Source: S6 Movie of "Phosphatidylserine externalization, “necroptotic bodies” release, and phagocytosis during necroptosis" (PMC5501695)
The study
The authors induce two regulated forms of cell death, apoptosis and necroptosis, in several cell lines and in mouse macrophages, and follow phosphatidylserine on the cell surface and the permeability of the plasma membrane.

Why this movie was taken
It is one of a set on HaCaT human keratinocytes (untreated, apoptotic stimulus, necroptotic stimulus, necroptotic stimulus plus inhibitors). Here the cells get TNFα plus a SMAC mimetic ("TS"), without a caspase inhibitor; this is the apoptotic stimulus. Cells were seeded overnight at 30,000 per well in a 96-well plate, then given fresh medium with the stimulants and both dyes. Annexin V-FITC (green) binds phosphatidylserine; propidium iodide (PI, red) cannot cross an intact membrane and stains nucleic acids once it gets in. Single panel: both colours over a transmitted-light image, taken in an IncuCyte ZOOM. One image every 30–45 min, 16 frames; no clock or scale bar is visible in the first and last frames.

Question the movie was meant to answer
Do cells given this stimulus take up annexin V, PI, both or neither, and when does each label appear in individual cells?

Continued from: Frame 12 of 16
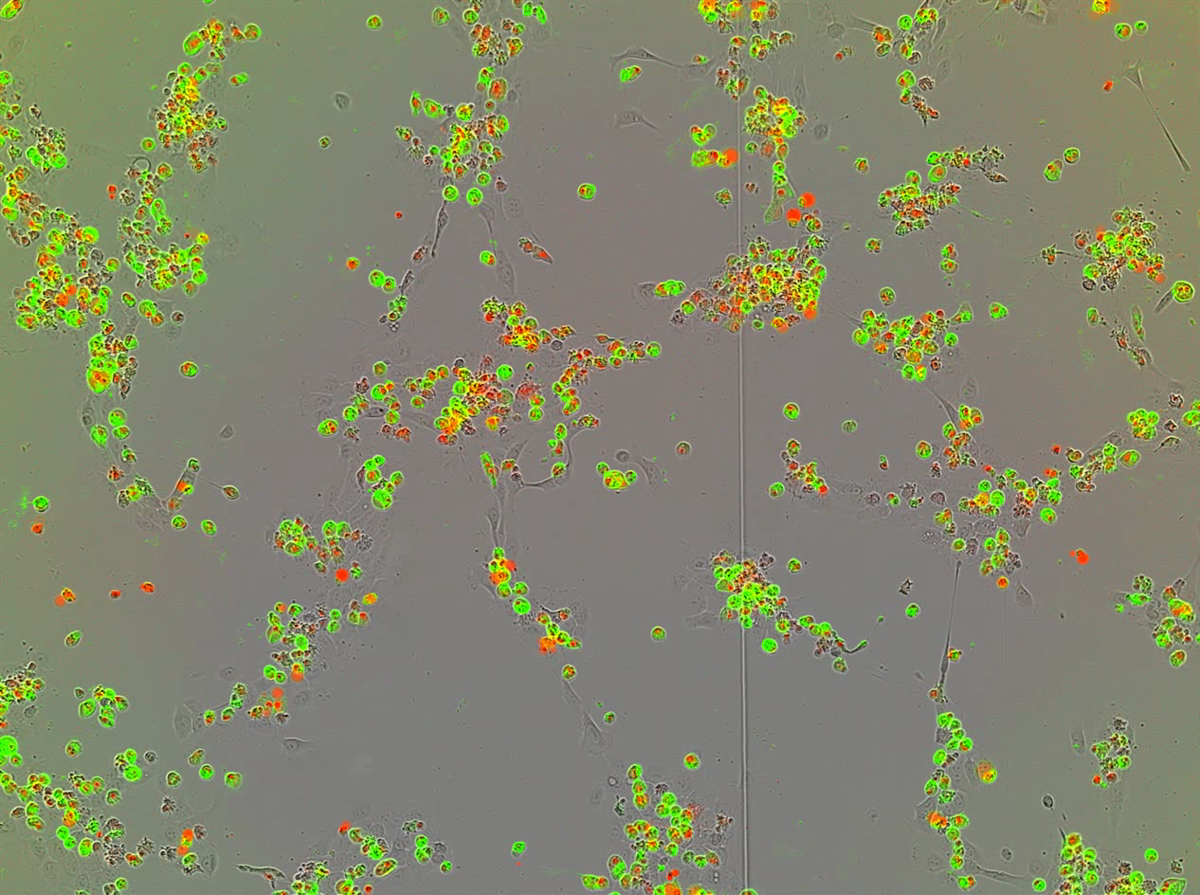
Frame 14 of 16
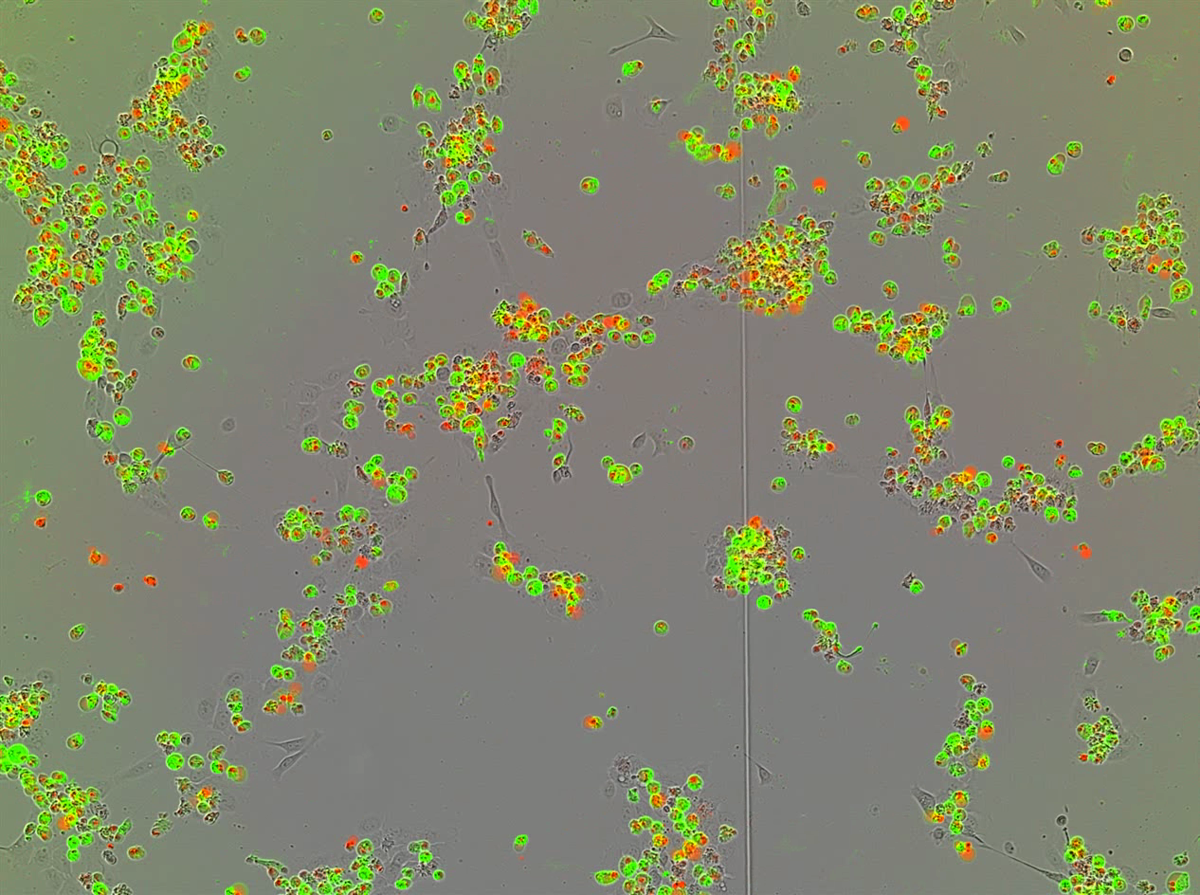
The HaCaT population is now mostly finishing its collapse, about 6.5–9.8 hours in, while the last attached cells commit one by one. The smooth arc below the central clump first thins around a swollen body, then condenses into a beaded, annexin V-negative cell. It was therefore probably dying, not just being pulled, and it too contracts before clear exposure. The blebbing, mostly unlabelled row to the right draws into the neighbouring clump but still carries little annexin V.

The compact clump below the centre rounds up and separates from its side strand, and a long cell bridge farther right disappears within one interval, leaving a blebbing body at its lower end, probably because contraction overcomes the remaining adhesions. The large annexin V-positive cell in the central clump still excludes clear PI. The spindle-shaped pair above it reverses that order: after at least two frames with PI cores and no clear annexin V, both cells begin to bind annexin V. Elsewhere PI cores persist inside annexin V rims, but dead cells now pile up out of focus over the clumps, which hides the order there.

A few spindle-shaped or branched cells remain smooth and label-free, so sensitivity probably varies between cells, perhaps through different caspase-8 or inhibitor levels.

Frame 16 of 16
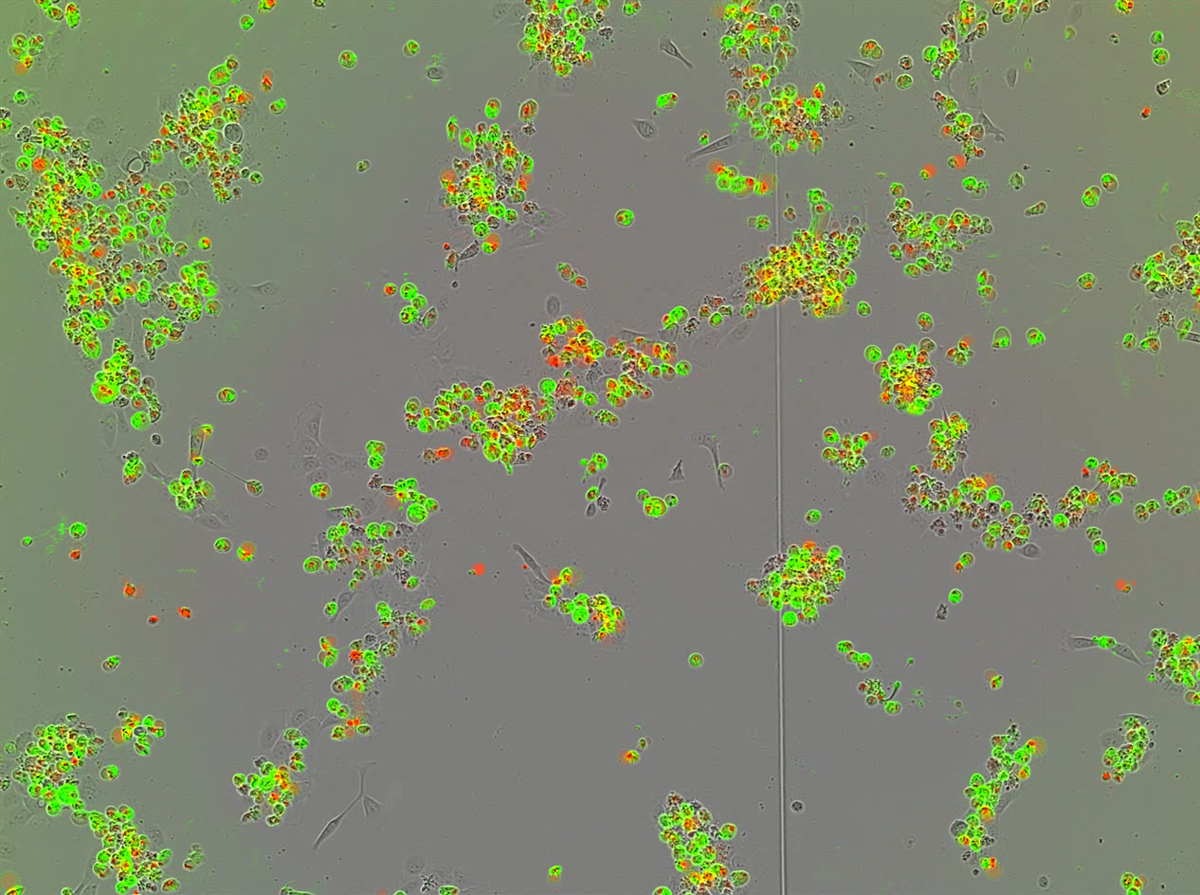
The HaCaT sheet ends, about 7.5–11.3 hours in, as compact islands of apoptotic cells with a few unlabelled survivors. Contraction is still remodelling those islands: the annexin V- and PI-positive row right of centre pulls into a tight ball, and the curved chain of labelled cells below the central clump shortens, probably as remaining cell–cell contacts pull in bodies that have lost their grip on the substrate.

Membrane failure stays incomplete. Many annexin V rims enclose PI cores, yet the large cell in the central clump still excludes clear PI, some blebbing cells in the right-hand clump still show little of either label, and PI-positive area has stopped growing.

Survivors remain active: of two small unlabelled cells in the central gap, one elongates and the other becomes a compact triangle, and a branched cell toward the lower left extends its processes, so their cytoskeletons still work. Another small survivor near the lower edge rounds up without label, through death or perhaps mitosis.

Across the movie, most tracked cells contract, expose phosphatidylserine, then admit PI after a variable delay, which fits apoptosis with secondary membrane rupture. A few do the reverse: the spindle-shaped pair, PI-positive first, now carries clear annexin V, probably because a leaky membrane lets annexin V reach the inner leaflet.

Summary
TNFα plus a SMAC mimetic turns a mostly healthy HaCaT sheet into islands of apoptotic cells within about 7.5–11.3 hours, while the untreated HaCaT sheet of the same study stays intact and closes its gaps. From other work, in HaCaT and other cells, cIAP loss lets RIPK1 assemble with FADD and caspase-8 (PMC3163271); caspases then drive blebbing and expose phosphatidylserine by disabling flippases and activating scramblases. The movie shows the outcomes, not these molecules.

At first only scattered cells carry label, probably mostly losses from handling. By frame 5 (2–3 h), many flat cells have shrunk and blebbed, mostly unlabelled. Annexin V spreads in frames 6–8 (2.5–5.3 h), usually without clear PI. By frame 10 (4.5–6.8 h), PI cores sit inside many annexin V rims, and the sheet has broken into clumps and strands. Membrane failure without phagocytes to clear the cells fits secondary necrosis. Through frame 16 the clumps tighten, PI-positive area levels off from about frame 12, some cells still exclude PI, and a few spread cells stay unlabelled. Commitment is asynchronous throughout. All times are nominal: frames 1 and 2 look closer together than later frames, and the delay after adding the stimulus is unknown.

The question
Treated cells take up both labels, usually annexin V first. The movie answers clearly for the population: annexin V-only cells or fragments rise from roughly 20 to 120 between frames 5 and 8 while clearly PI-positive ones stay near 20–25, then PI-positive ones reach roughly 70 by frame 11. For individual cells it answers partly. One cell beside the left-hand gap carries annexin V in frame 8, a small, dim PI core in frames 9–10 and a larger one in frame 11; others gain PI by frames 4 and 7. A cell in the central clump blebs in frame 6, binds annexin V in frame 7 and still excludes clear PI in frame 16, so the delay ranges from one interval or less to beyond the end. A minority differ: a few cells admit PI before clear annexin V or with it, and some stay unlabelled. Sampling every 30–45 min, stacked clumps and background haze limit the order in many cells.

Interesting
1. Blebbing precedes detectable exposure by roughly one interval in several cells (frames 5–7). Contraction may need less caspase activity than scrambling, or weak annexin V binding may be missed. I am fairly sure of the order, unsure of the cause; in fibroblasts, blocking ROCK1 cleavage stops forceful contraction but not exposure (PMC8087448), so contraction need not cause exposure. Test: minute-scale imaging with a caspase-3 reporter, with and without ROCK inhibition.

2. A few cells admit PI without prior annexin V. A spread cell beside two PI-bright floaters has nuclear PI in frame 8 and annexin V in frames 9–10; a spindle-shaped pair has PI by frames 11–12 and annexin V from frame 14; two flat cells gain both together in frame 6. They may rupture directly, with annexin V then reaching the inner leaflet. The order is clear at this sampling; the route, including necroptosis, is a guess. Test: stain for phosphorylated MLKL and cleaved caspase-3, and add a RIPK3 inhibitor.

3. Dying cells gather into compact islands (frames 10–16) instead of scattering. Residual cell–cell adhesion probably outlasts substrate adhesion. The gathering is clear; the cause is a guess. Test: image E-cadherin and focal adhesions live, and block E-cadherin.

4. A few spread cells remain unlabelled at frame 16, and some still change shape. They may resist through low caspase-8 or high cFLIP, or may simply be late; HaCaT cells have low cFLIP, and adding its long form protects them from a related stimulus (PMC3163271). Survival to the end is clear; resistance is uncertain. Test: extend imaging, re-stimulate survivors, and compare caspase-8, cFLIP and TNFR1 cell by cell.

